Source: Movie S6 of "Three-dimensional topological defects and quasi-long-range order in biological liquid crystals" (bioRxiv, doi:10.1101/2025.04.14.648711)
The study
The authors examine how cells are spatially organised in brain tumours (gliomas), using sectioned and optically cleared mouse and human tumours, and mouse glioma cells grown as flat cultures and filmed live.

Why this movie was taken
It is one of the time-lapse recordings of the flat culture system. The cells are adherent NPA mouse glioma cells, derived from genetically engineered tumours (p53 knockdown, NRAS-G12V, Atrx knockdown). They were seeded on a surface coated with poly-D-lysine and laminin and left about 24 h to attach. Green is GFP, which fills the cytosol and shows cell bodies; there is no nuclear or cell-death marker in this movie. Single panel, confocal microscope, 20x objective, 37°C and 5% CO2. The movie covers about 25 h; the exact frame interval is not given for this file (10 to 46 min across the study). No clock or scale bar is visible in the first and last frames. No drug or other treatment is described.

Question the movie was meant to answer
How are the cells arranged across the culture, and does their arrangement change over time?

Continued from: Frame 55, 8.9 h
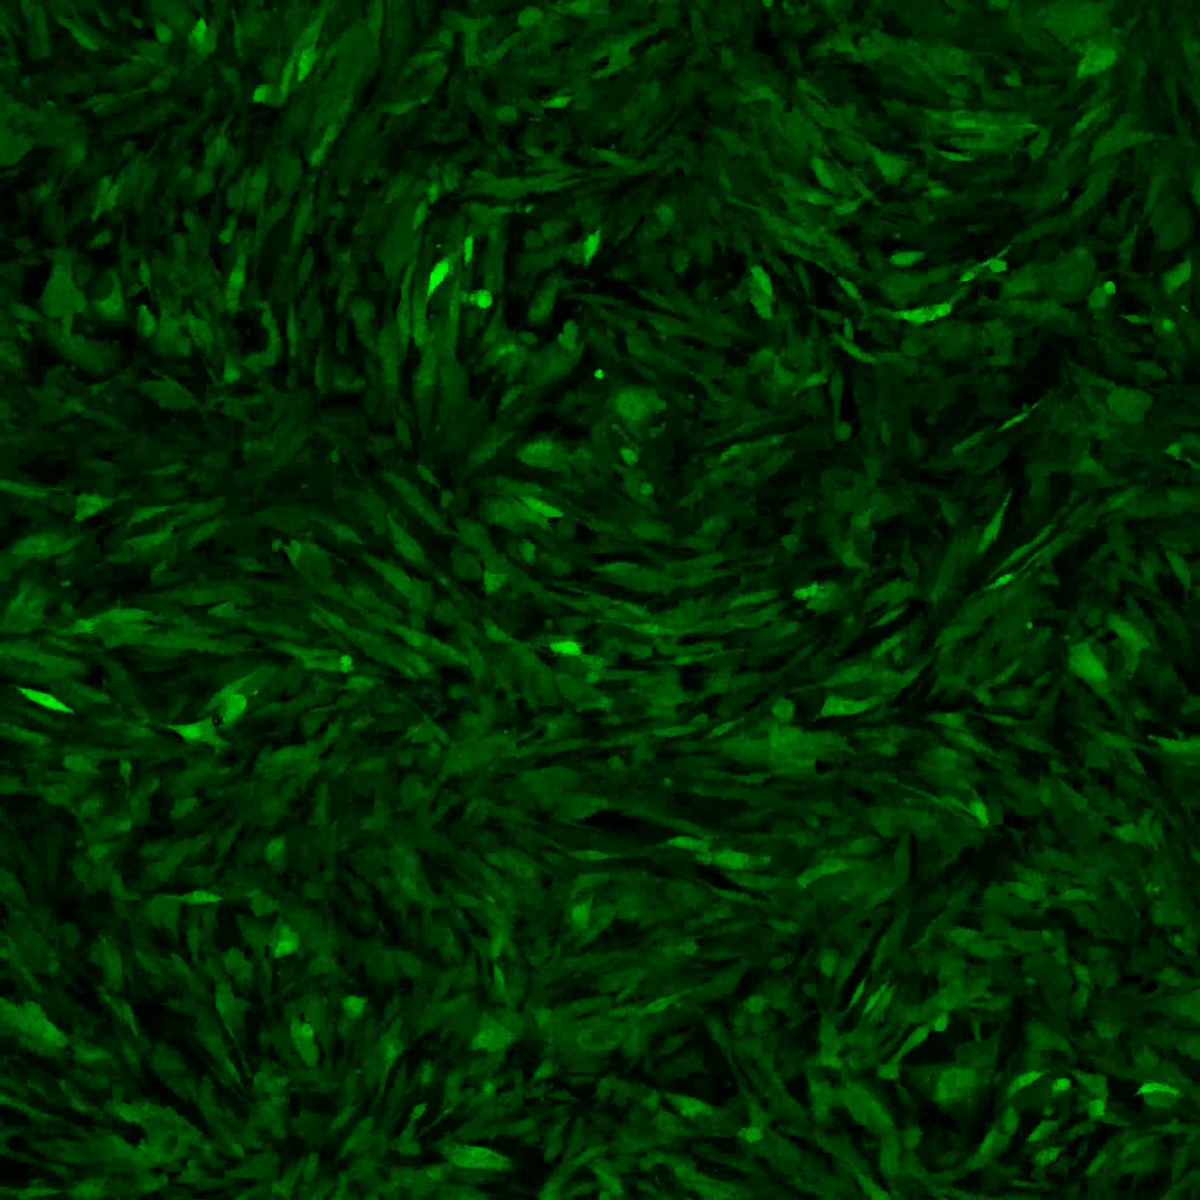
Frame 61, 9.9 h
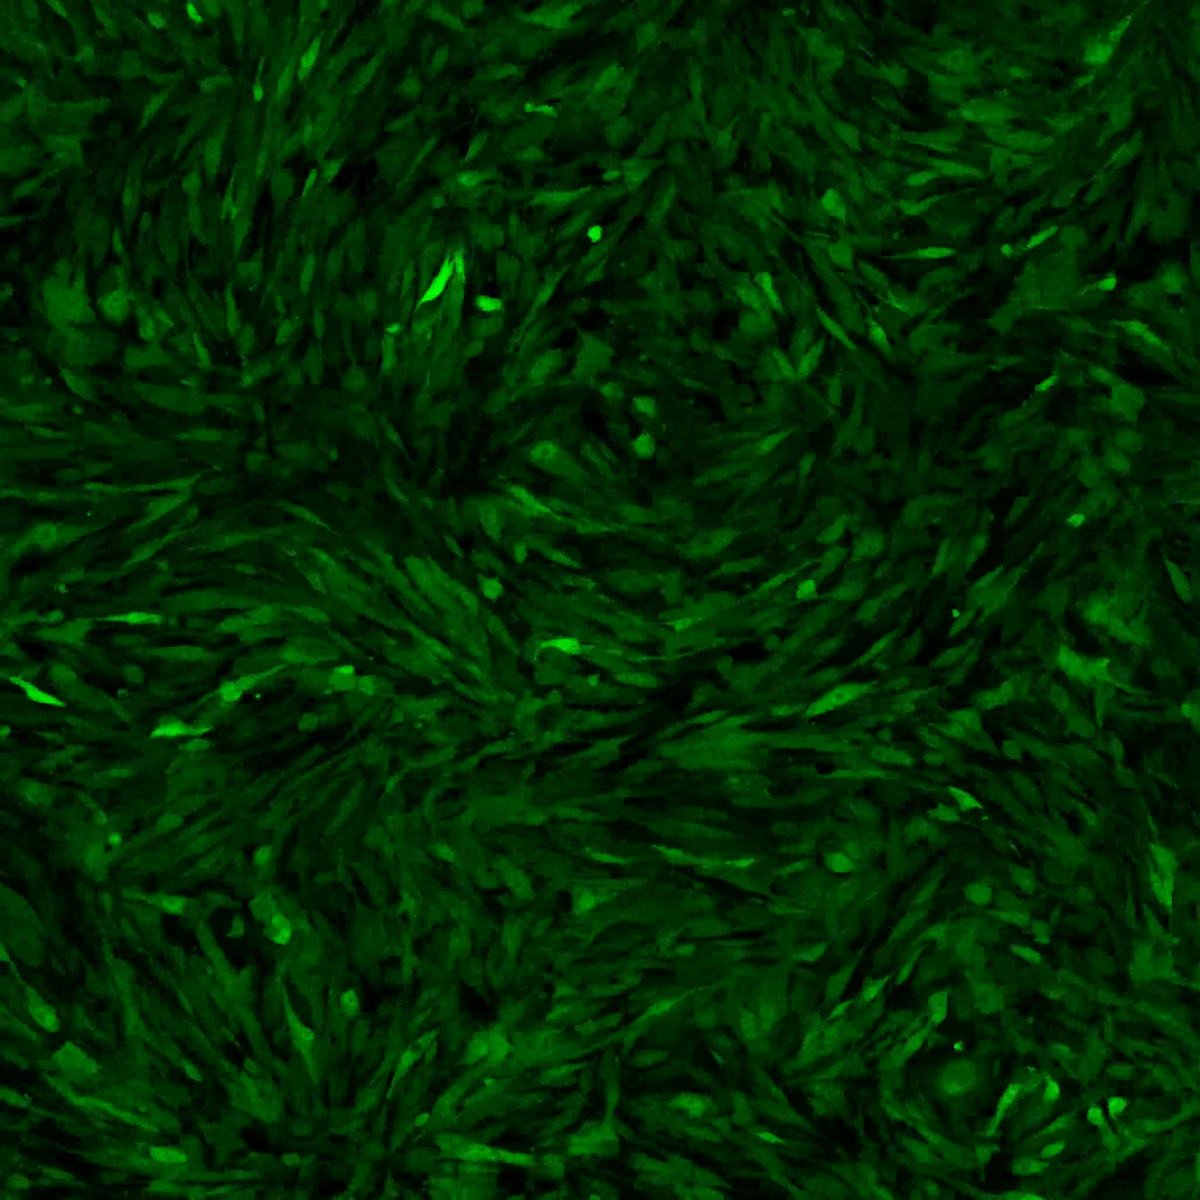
The glioma cells are consolidating the whorl while its centre remodels. Slim cells stack more continuously around its lower arc, and to its left a group of spindles becomes longer and more parallel, running into that arc. Comet-like points, where cells fold round a sharp bend, now sit on the whorl's left and right sides. Averaged round the ring, cells begin to drift weakly anticlockwise, at roughly a fifth of a body length per hour and mostly along the lower arc and right side. That is barely more than chance motion elsewhere in the culture, so it may be a short shared drift rather than a turning whorl; the bright band cell itself stays nearly in place.

In the core, the broad cell draws in abruptly between 9.2 and 9.4 h to a thick bar beside a new gap, then shortens; by 9.9 h only compact bodies remain there. Actomyosin retraction fits, as does mitotic rounding. The small bright body is no longer seen from 9.4 h, perhaps drifting out of the focal plane, detached or engulfed. On the lower arc, a ragged cell rounds by 9.0 h and stays compact without breaking up, while the bright band cell grows a thin process along the local axis.

Low on the right, neighbours curve more clearly around another broad cell, suggesting a second, smaller whorl. Low on the left, spindles instead fan outward, so order differs between patches.

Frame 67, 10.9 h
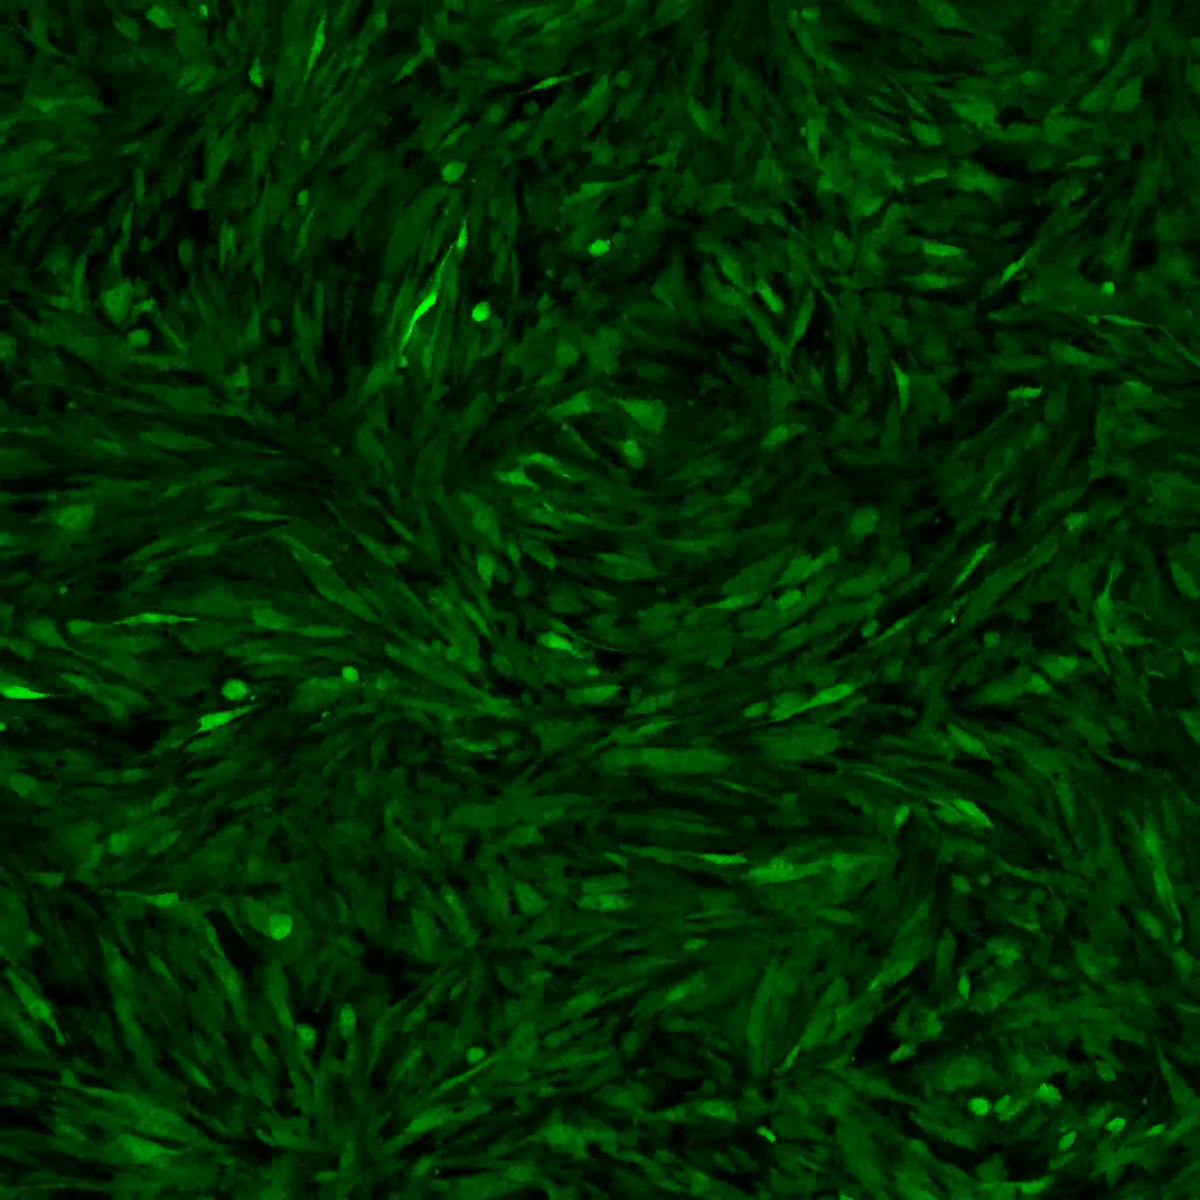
The glioma cells are keeping their large whorl while its centre re-spreads. In the core, a compact body opens by 10.2 h into a wedge-shaped cell with a broad front, which persists to 10.9 h, so rounding there was reversible and death is unlikely for this cell; renewed grip on laminin or mitotic exit would fit. The small bright body reappears near its old site at about 10.5 h and is gone again by 10.9 h. It was therefore probably not engulfed earlier; a loose remnant moving in and out of focus fits better. Just left of the core, blunt cells slim from about 10.4 h into stacked spindles slanting inward, as contact guidance would predict. The weak anticlockwise drift is no longer detectable around the whorl, so it was brief at most.

At the lower arc's left end, a compact cell lengthens by 10.4 h along its neighbours. In the upper left, the bright spindle stretches thinner along its own axis, while its compact neighbour becomes smoothly round.

Low on the right, the branched bright cells give way to scattered compact bodies by about 10.5–10.9 h, probably through retraction, division or death. My proposed second whorl looks less distinct, so it may have been transient.

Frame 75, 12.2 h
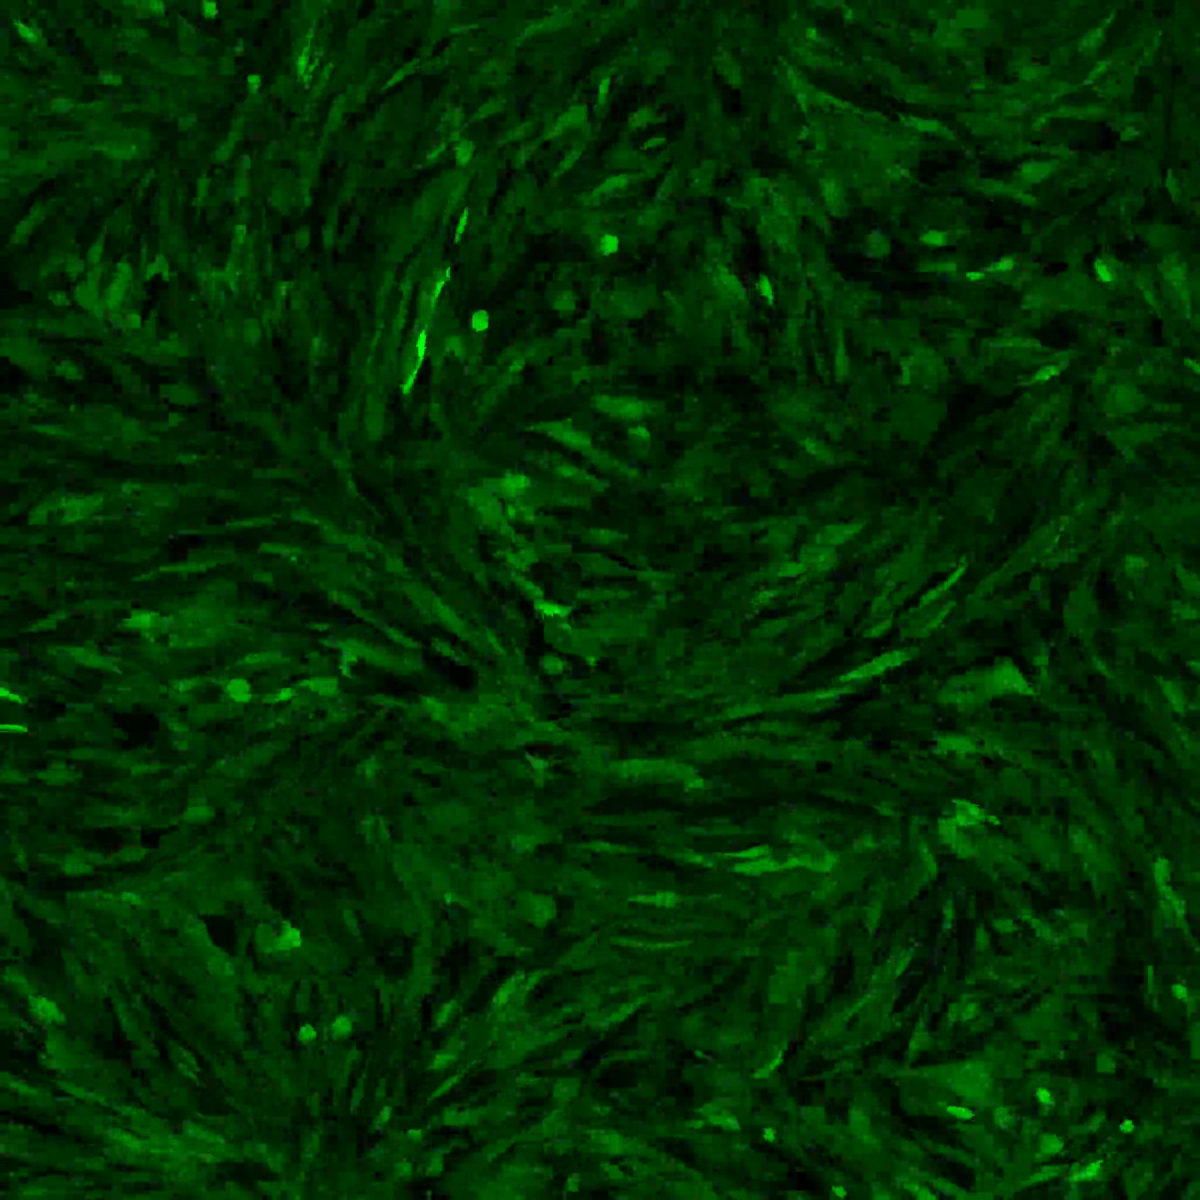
The glioma cells open the large whorl into a bowl and begin to slow down. Until about 11.2 h cells still turn almost full circle around the core; by 11.5 h the upper right no longer closes the ring, probably because the comet-like point there moves outward. The lower arc, the left flank and the comet-like point on the left remain. Typical crawling is falling from nearly half a body length per hour, perhaps because less free laminin remains: cell-free area is now a small fraction of that at the start. Crowding could also jam the cells; this is inference, and compression exaggerates stillness in dim areas.

On the right of the arc, the bright spindle slides about half a body length along its own axis, mostly before 11.3 h, then slims against its neighbours. Beyond it, a gap opens by 11.3 h, widens until 11.7 h and is largely covered by 12.2 h, with a broad wedge-shaped cell at the site, as lamellipodial spreading would predict.

Below, compact cells give way from about 11.0 h to slim ones radiating downward like a fan. This probably accommodates mismatched orientations where patches meet, and it replaces the second whorl I proposed.

In the upper left, the bright spindle becomes a longer, thinner rod while its round neighbour stays intact, giving no sign of breakup.

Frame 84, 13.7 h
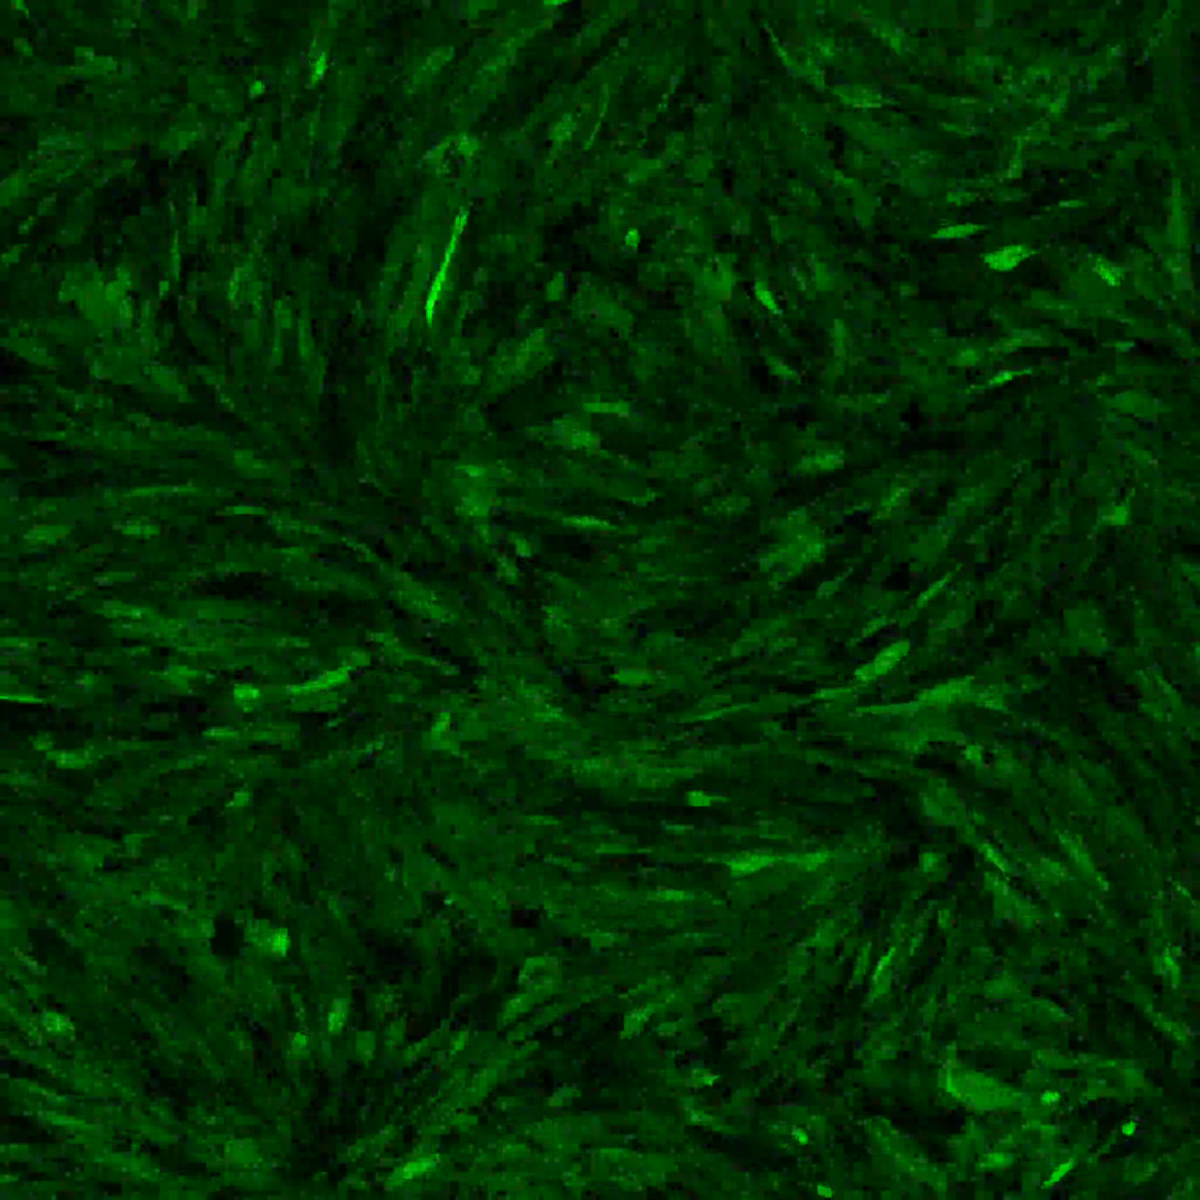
The glioma cells are holding the bowl-shaped pattern while they slow further and the core loosens. Recognisable bright cells now cover about a third of a body length per hour, somewhat less than earlier. Short parallel spindles at the core's left side persist until about 13.2 h, then shorten and blunt. To the right, a slim strand gives way to a broad, diffuse patch of GFP, probably a cell spreading. The core may stay mixed because no single axis satisfies all its neighbours.

On the lower arc, the wedge-shaped cell narrows into a long spindle along the local axis after 12.8 h, as contact guidance predicts. The adjacent bright spindle instead thickens late with little net travel, and no shared rotation is detected.

In the upper left, the thin rod keeps its upper end nearly fixed while its lower end draws up, mainly after 12.8 h, suggesting actomyosin-driven retraction. Its round neighbour shrinks abruptly to a smaller body at 12.3 h, then to a dot by 12.5 h, and is gone by 12.8 h. Loss from the sheet, by death or by lifting off through the focal plane, fits better than flattening, since no spread cell takes its place. Below the arc, the fan remains distinct, with cells splaying to both sides where patches meet.

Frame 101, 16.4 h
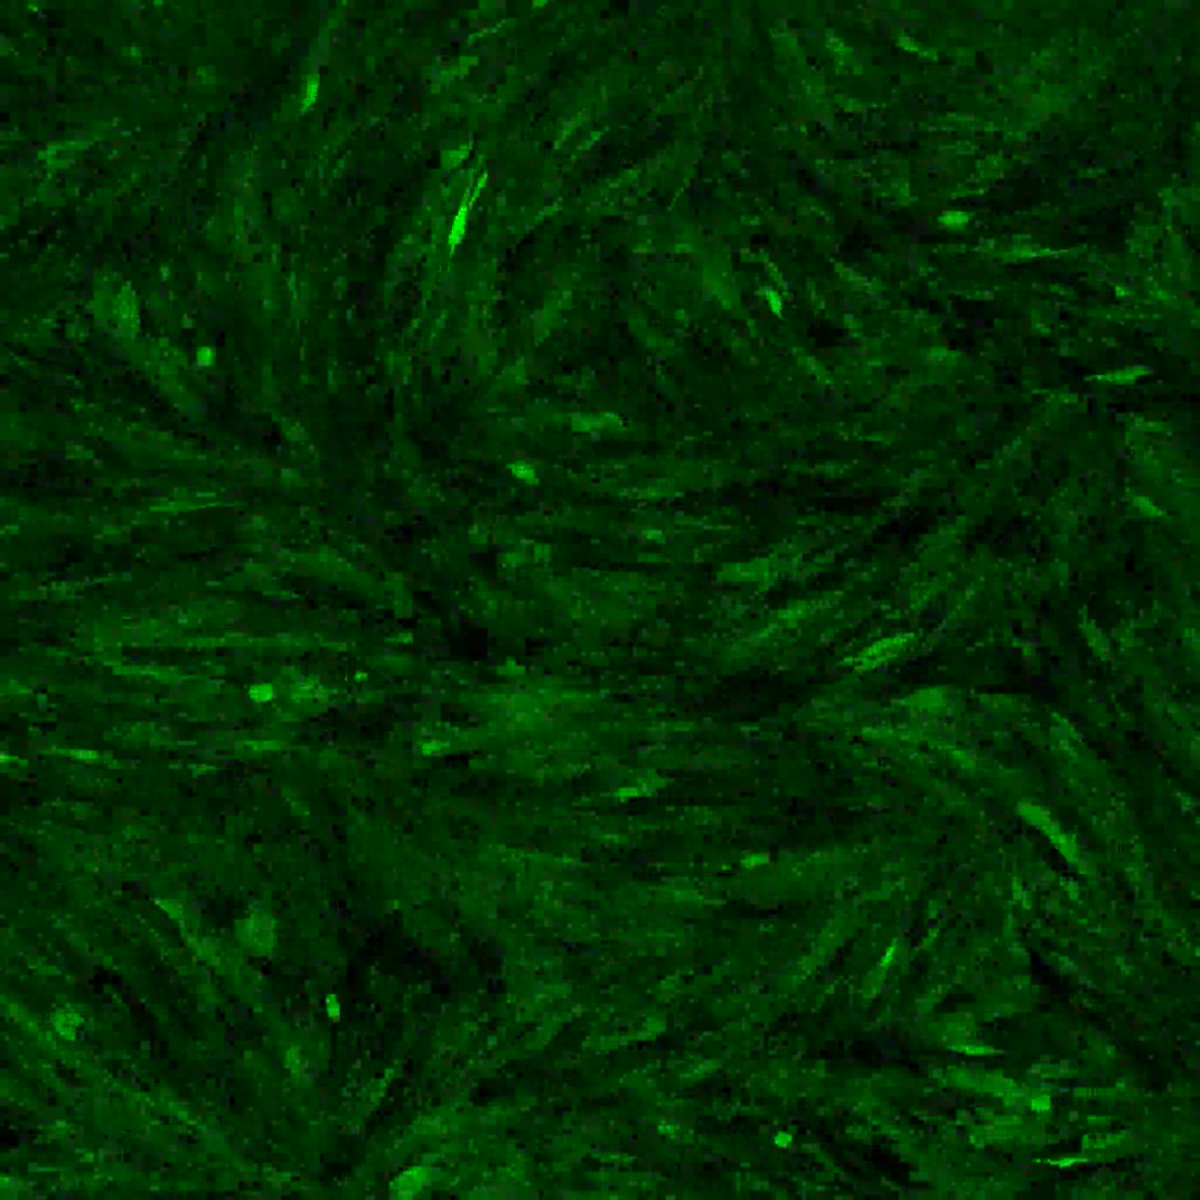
The glioma cells are extending order inward while the culture grows quieter. The lower half of the bowl's core, which held blunt, mixed bodies, now carries long, shallow-curved streaks nearly continuous with the arc beneath. Most of this appears by 15.1 h and holds afterward. The diffuse patch on the core's right gives way to a slim spindle along the local axis by 14.6–15.1 h, then fades into its surroundings, so spreading there was probably temporary. My earlier idea that the core must stay mixed was too strong; the disordered centre can shrink, probably as contact guidance recruits cells from its edge.

Movement keeps falling, and local alignment has almost stopped rising, so the pattern is settling rather than still being rebuilt. Only about 1% of the area remains cell-free. In aligned myoblast sheets, disordered points likewise pair off and vanish until a stationary remainder persists (PMC10019763), and crowding may hold these cells in the same way.

In the upper left, the bright rod now advances at its upper end too, shortening and thickening as it shifts along its axis, so its earlier retraction fits a crawling cycle. Low on the left, one small gap fills while a larger clearing opens nearby from about 15.5 h, but the fanning cells around it keep their orientation. Late fine outlines are softened by compression.

